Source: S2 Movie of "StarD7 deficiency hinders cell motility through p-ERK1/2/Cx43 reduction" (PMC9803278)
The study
The authors silence StarD7 in HTR-8/SVneo cells, a non-tumoral, migratory human trophoblast line, and use wound healing assays, protein measurements and re-expression experiments to test what StarD7 and the gap junction protein connexin 43 (Cx43) do in cell migration.

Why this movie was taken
It is one of three matched recordings of individual cells at a wound edge. The cells here stably carry a short hairpin RNA against StarD7 (shD7) and were transiently transfected with the empty GFP plasmid (EV-GFP), which has no Cx43 insert. The companion movies show control cells (shC) with EV-GFP and shD7 cells with a plasmid encoding Cx43 and GFP. Green is GFP and marks transfected cells; untransfected cells are not labelled. Single panel; the acellular space is left of the white dashed line. One picture every 15 min for 120 min (9 frames), with time printed in the frame. No scale bar is visible in the supplied frames.

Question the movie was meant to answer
How do individual StarD7-silenced cells carrying the control plasmid behave at the wound edge over 2 h, and how far, if at all, do they move relative to the line?

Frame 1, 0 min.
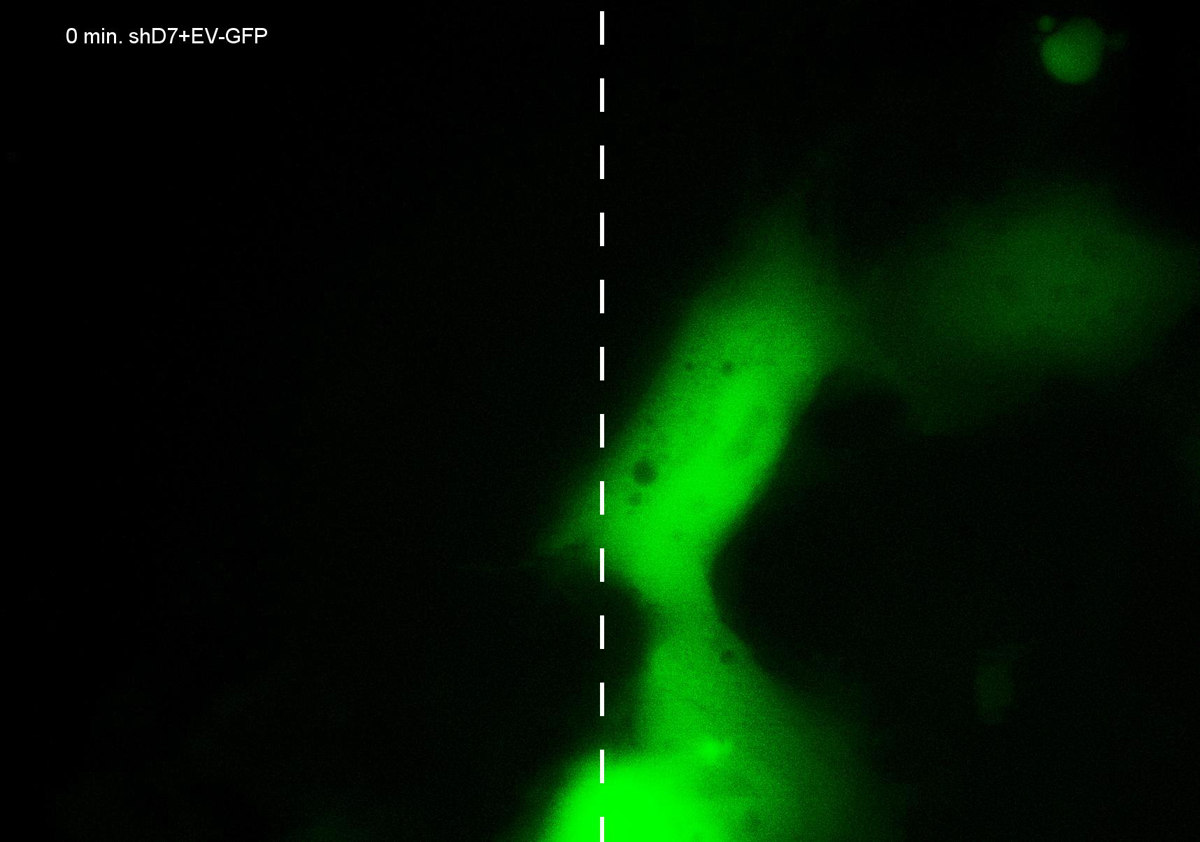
Trophoblasts at a wound edge normally close the gap by polarising toward it: actin polymerisation pushes a lamellipodium forward, new adhesions grip the substrate, and actomyosin pulls the cell body and rear along, while contacts with neighbours restrain or coordinate each cell. In these HTR-8/SVneo cells a short hairpin RNA silences StarD7, known from other work to carry phosphatidylcholine to mitochondria (PMC5562819). The empty plasmid supplies GFP without added Cx43, so this recording gives the silenced baseline against which Cx43 re-expression can be judged.

At time zero, one elongated cell lies obliquely at the margin, its lower end already across the line and drawn out into a single hair-like filament that reaches about a third of the cell's length into the acellular space. The cell is exploring the wound but is not clearly committed to it, since most of its length runs along the edge and no broad lamellipodium is evident. GFP fills the cytoplasm and is brightest in a central zone holding soft, pale bodies, probably the nucleus with its nucleoli; the sharper dark discs beside it are probably vacuoles or lipid droplets. A narrow neck joins the cell to a second one below, either a contact or an overlap. A very bright, probably thick cell straddles the line beneath them, and a dimmer one sits behind. Unlabelled neighbours may occupy the dark areas.

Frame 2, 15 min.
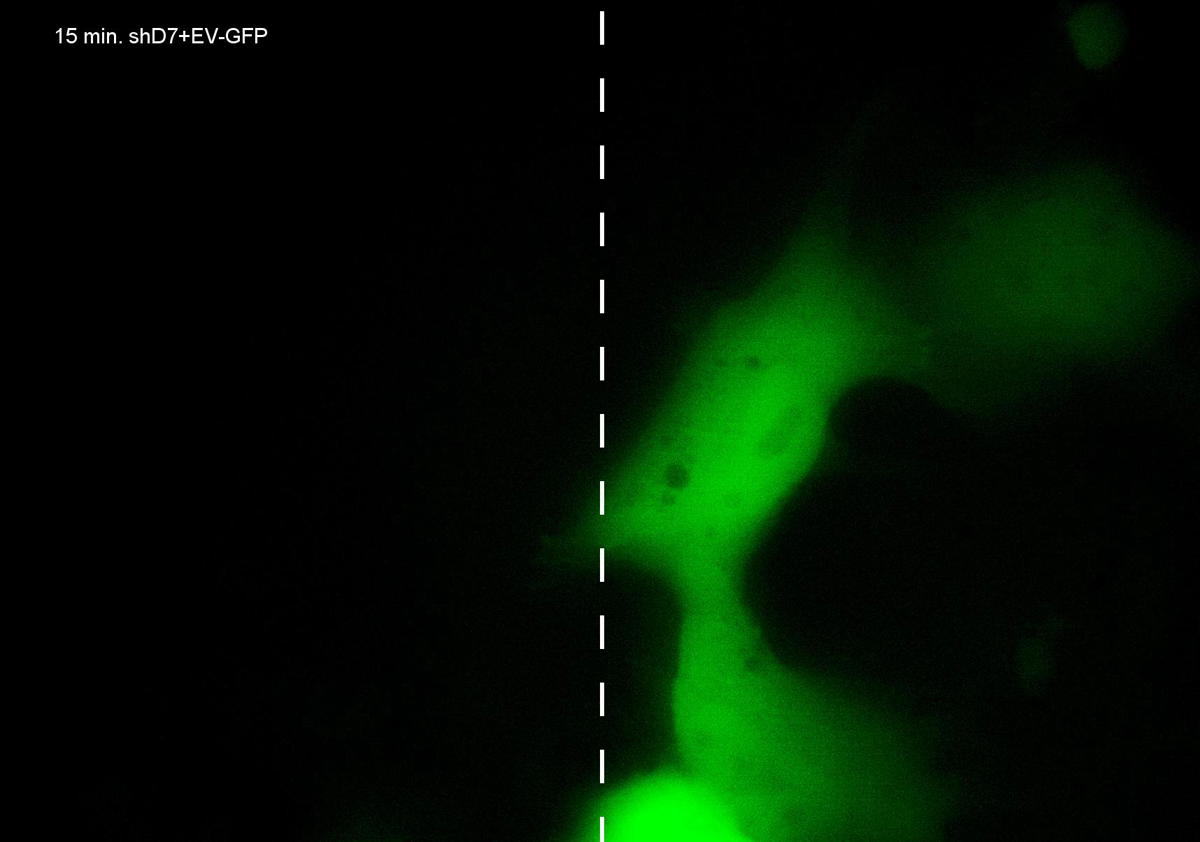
The silenced cell makes no advance into the wound in these 15 minutes. Its nucleus and the dark compartment beside it both sit farther from the line, by about a fourteenth of the cell's length, but the neighbours, the isolated bodies behind the margin and even a faint GFP-positive cell out on the wound side shift in the same direction, so this retreat is probably mostly field drift rather than active retraction.

The front changes on its own. The hair-like filament is no longer seen, so the farthest reach past the line roughly halves; it probably retracted, although this picture is also slightly dimmer and could hide it. The blunter base of the process stays where it was while the body moves away, so either it extended a little against the drift or adhesions held it. It now ends in short, frayed fibres without a broad lamellipodium, and at the opposite, upper end a thin process reaches farther out than before.

The neck to the lower cell persists and looks slightly thinner, with a deeper, smooth concavity on its wound side. That shape would fit cortical tension between attached points, though whether it is a true junction remains unresolved.

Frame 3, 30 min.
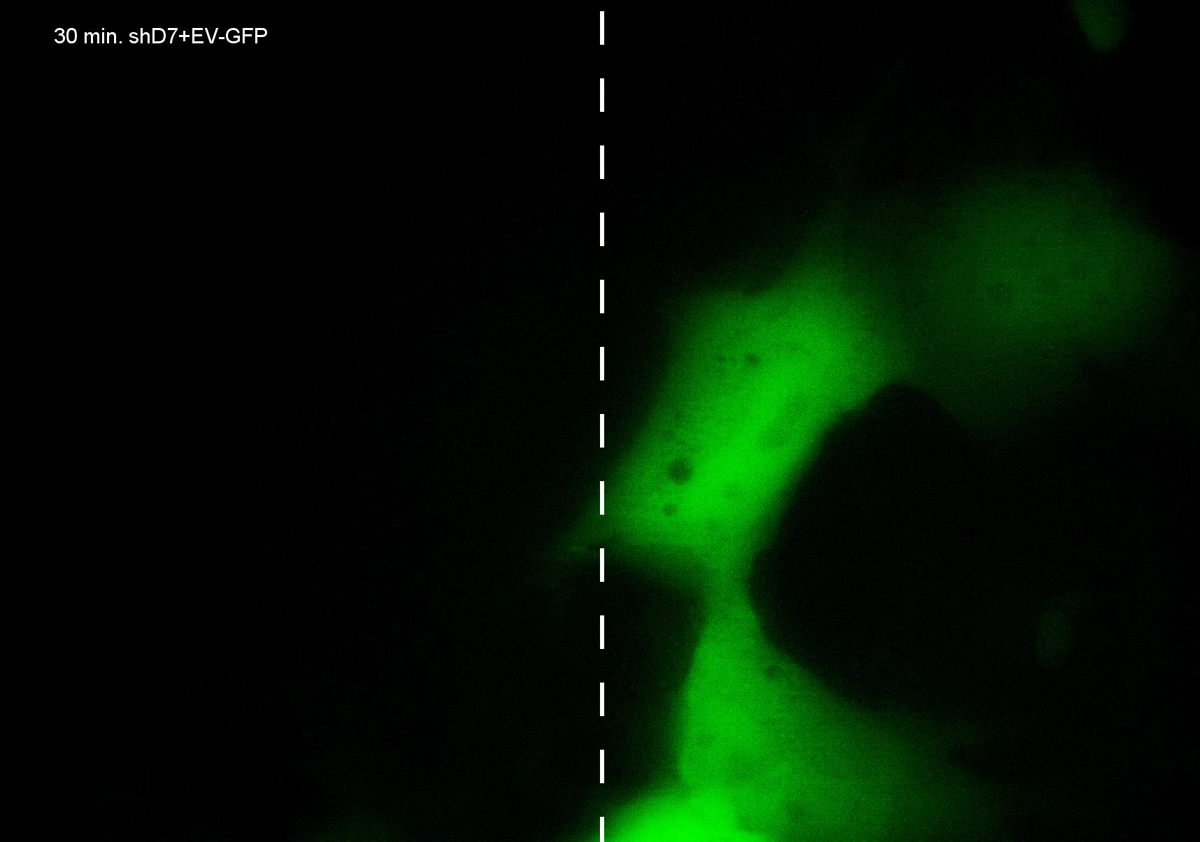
The silenced cell remains in place and reshapes instead of migrating. Its nucleus and GFP-excluding compartments hardly shift relative to the line. Toward the wound, the solid part of the lower process draws back almost to the line, leaving faint fibres that splay beyond it about as far as before or slightly farther. They could be filopodia or retraction fibres left as the thicker protrusion failed to stabilise on adhesions.

Meanwhile the upper part of the cell widens on its wound-facing flank into a blunt shoulder that moves toward the wound by nearly a tenth of the cell's length. This probably reflects local actin-driven spreading, so protrusive activity persists without moving the cell body. The thin process at the upper end dims but still reaches at least as far as before, so that end has not yet let go.

The neck narrows clearly, by about a quarter, as the lower cell's visible compartment moves away from the wound. Because the upper body stays put, shared drift cannot explain this; the link is probably being stretched between the two cells, but it has not broken.

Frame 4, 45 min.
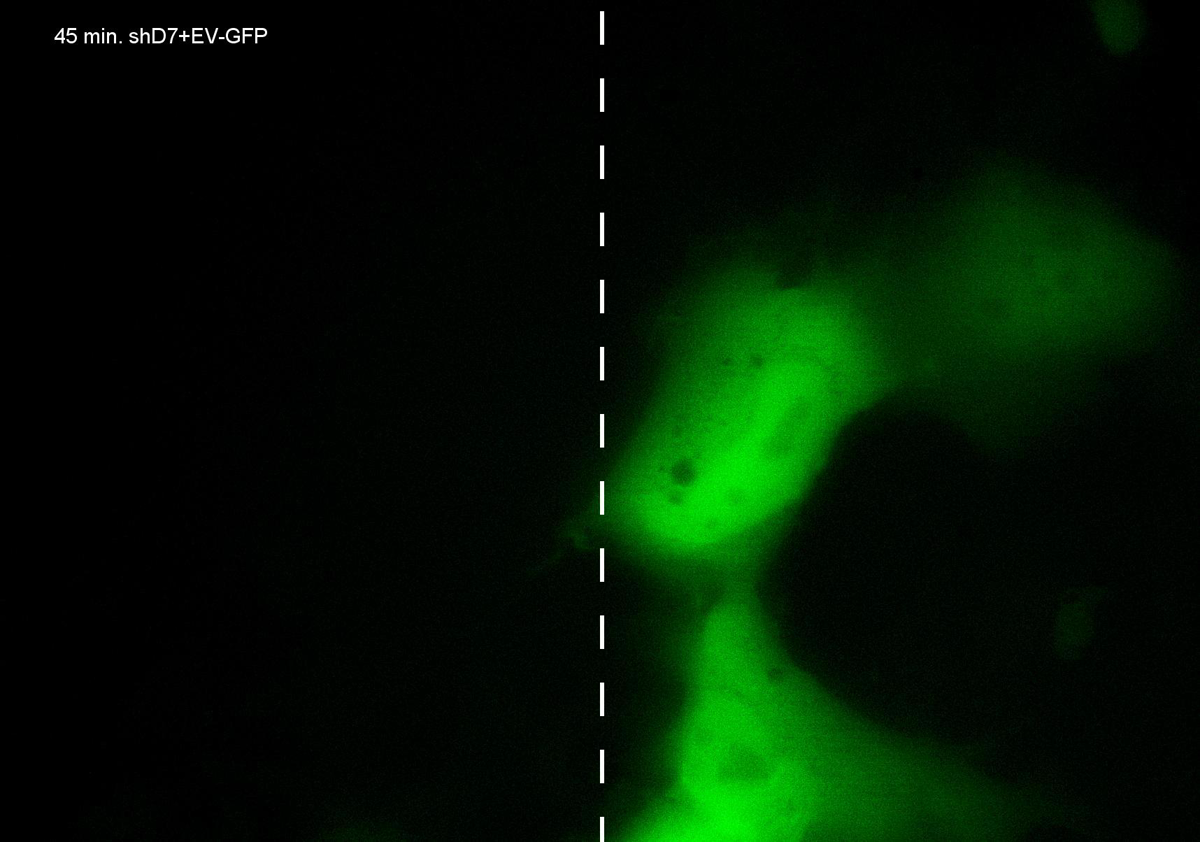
The silenced cell still does not advance, but it remodels both ends. At the upper end the long thin process is gone and a broad, dim, ragged-edged sheet now fringes the whole end and runs down onto the wound-facing shoulder. It resembles a thin lamella, so actin-driven spreading is probably widening that end without drawing the nucleus forward.

At the lower end the cytoplasm rounds up into a smooth, bright border, and the bridge beneath fades to a dim strand at about two-fifths of the cell's peak brightness. The lower cell now ends in a tapered apex facing that strand. Cytoplasm has probably drained from a thinning contact as cortical actomyosin pulls each side in, although a focus shift could exaggerate the dimming. Faint GFP still spans the gap, so separation is not shown.

Toward the wound, the process persists beyond the line as one short fibre without broadening. It may sense or hold the substrate, but it is not drawing the body forward.

The isolated bodies behind the margin move farther from the wound while compartments in both cells stay put and the dim cell's shift slightly toward it. The bodies are therefore moving on their own, perhaps carried by unlabelled cells, and make a poor drift reference.

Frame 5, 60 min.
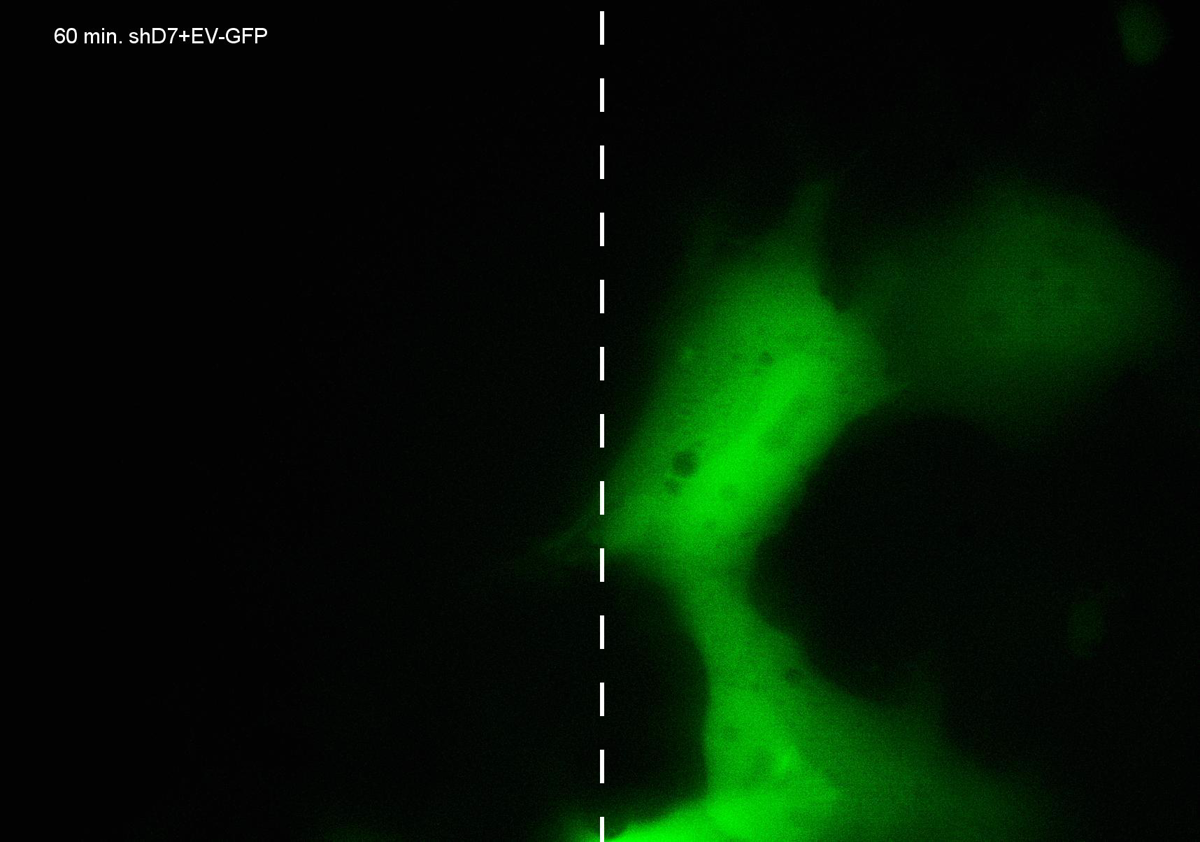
The silenced cell stays connected to its lower neighbour and still does not advance. The bridge that had faded now carries GFP continuously between the two bodies, and the upper cell has lost its rounded lower border. My 45 min reading of a weakening, draining link was therefore overstated. Cytoplasm may have flowed back in, but finer edges elsewhere suggest that a focal plane nearer the substrate contributes. Continuous GFP does not show gap-junction coupling, because GFP is too large for those channels; overlap or an unresolved cytoplasmic bridge remains possible.

The cell renews its probing of the wound: the single fibre beyond the line becomes a splayed fan, and its faint tips reach nearly twice as far. The nucleus and large GFP-excluding compartment nevertheless keep their distance from the line. The dim cell's body also stays almost still, while the lower cell's compartment and the isolated bodies shift away from the wound, so these are separate movements rather than one field drift. The upper cell remains held among several points: the fan beyond the line, a pointed process that has re-formed at its upper end, and the bridge. The concave margins between them suggest tension spread among competing attachments, with no dominant front.

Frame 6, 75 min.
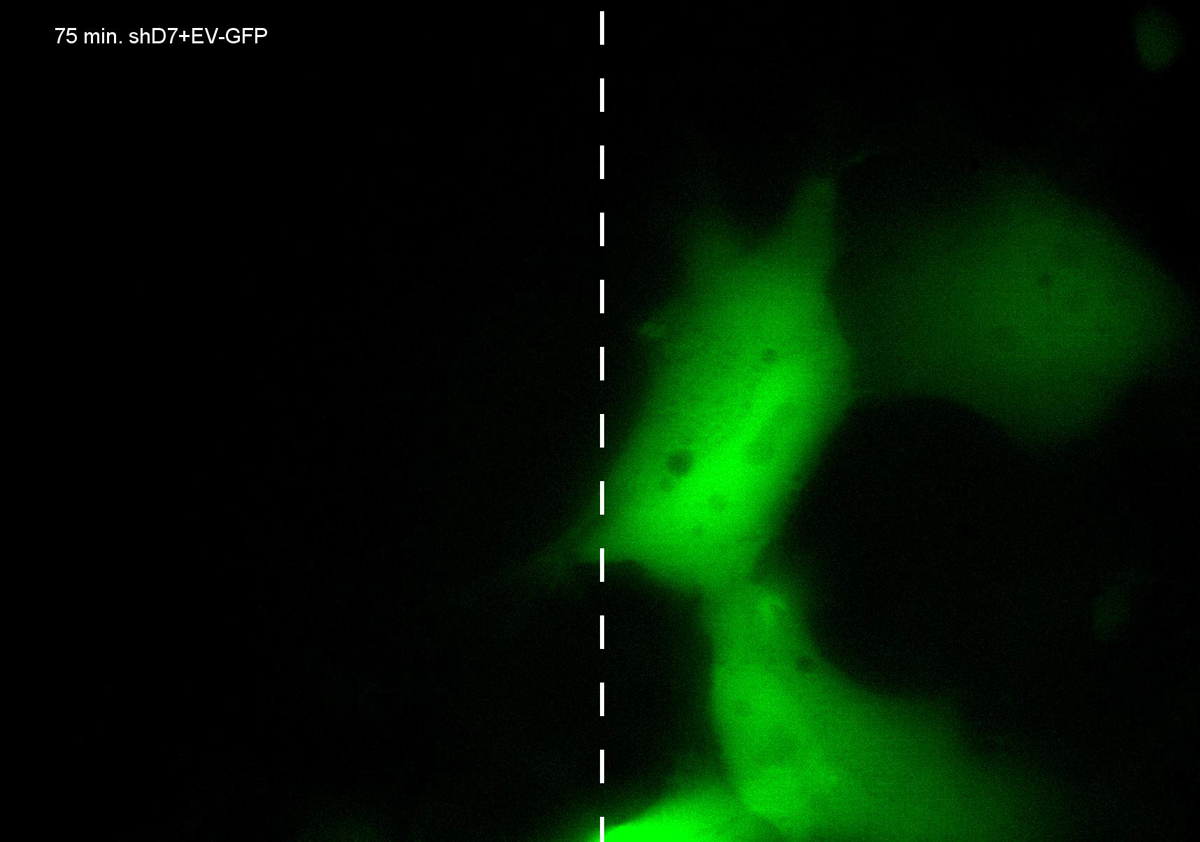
The silenced cell draws in its rear flank without advancing. The shoulder and short spike facing the dim cell withdraw, yet the large GFP-excluding compartment shifts toward the wound by barely more than flicker. Actomyosin contraction or lost rear adhesion could cause this, but in productive migration the body would follow. Meanwhile the fine process beyond the line reaches slightly farther, still faint and narrow, and the upper end keeps a pointed process plus a second blunt one, so protrusion remains divided between directions.

At the link, the upper cell regains a distinct lower border, and the lower cell ends against it in a small bright fold, probably a ruffle. This favours two cells touching or overlapping and weakens my suggestion of a cytoplasmic bridge. The lower cell's compartments move up toward the upper cell and slightly away from the wound, so the link is now shortening rather than stretching. That could be contraction toward the contact or the lower cell crawling along the edge; neither closes the wound.

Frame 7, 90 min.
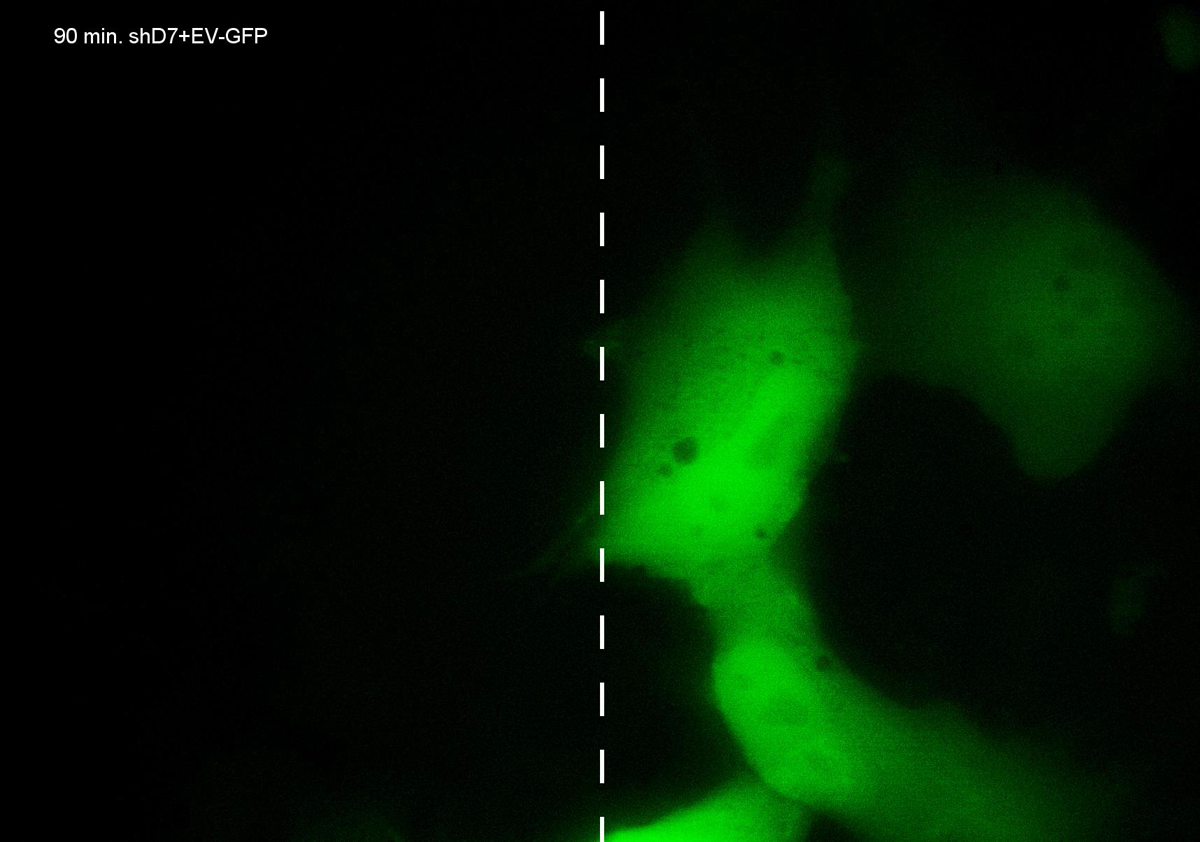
The silenced cell now spreads its wound-facing flank toward the line while its nucleus does not advance. The upper flank fills out, the lower corner stays at the margin, and a small tuft on the flank, perhaps a ruffle, reaches the line. The nucleus keeps its distance, yet the large dark compartment beside it slides upward and slightly back, so that compartment is being moved inside the cell and no longer reports the position of the body. Actin-driven spreading without traction on the body would explain the broadening.

Beyond the line, the faint fan shortens into a few straight fibres. They could be filopodia or retraction fibres, but not a lamellipodium. Both processes at the upper end persist and end in fine tips, so protrusion is biased more toward the wound than before but is still divided.

The contact fold has disappeared, as a transient ruffle would. The lower cell's nucleus now stands out as a bright oval with pale nucleoli, and it has moved up toward the contact. The dimmer, ragged-edged sheet between it and the upper cell is therefore thin cytoplasm, probably the lower cell's, although its wound-side edge could belong to either. Meanwhile the dim cell extends a blunt lobe along the margin, not into the wound.

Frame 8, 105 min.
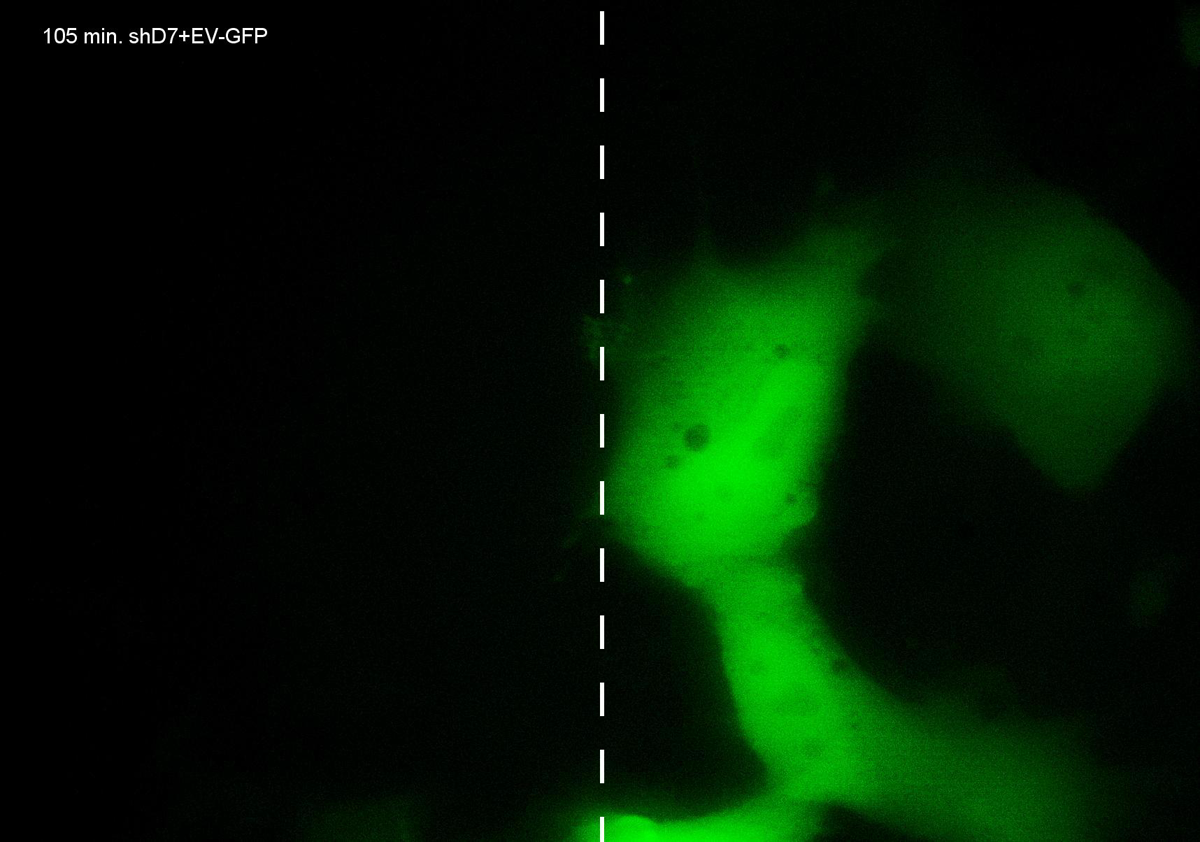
The silenced cell withdraws its lower corner but keeps spreading along the upper part of its wound-facing flank. The corner that reached the line rounds back into an oblique edge and the fibres beyond it break into short fragments, so the gain there was transient; the protrusion probably lacked adhesions firm enough to bear tension. Above it the flank moves slightly closer to the line, and the tuft grows into a frayed ruffle that just crosses it. Protrusion has therefore shifted along the edge rather than stopped.

The nucleus stays within a few percent of the cell's length of its earlier position. The large dark compartment slides farther up alongside it, and a small compartment near the lower border probably moves up and back, which fits the lower end contracting.

The two upper processes shrink to a hair-like fibre and a small knob, as retracting processes leave behind, while the upper rear corner becomes a broad process meeting the dim cell's margin, as contact or overlap.

At the link, a dim groove separates the upper cell from the sheet, which is continuous with the cytoplasm around the lower cell's nucleus. The sheet therefore probably belongs to the lower cell, pushing or spreading up against its neighbour.

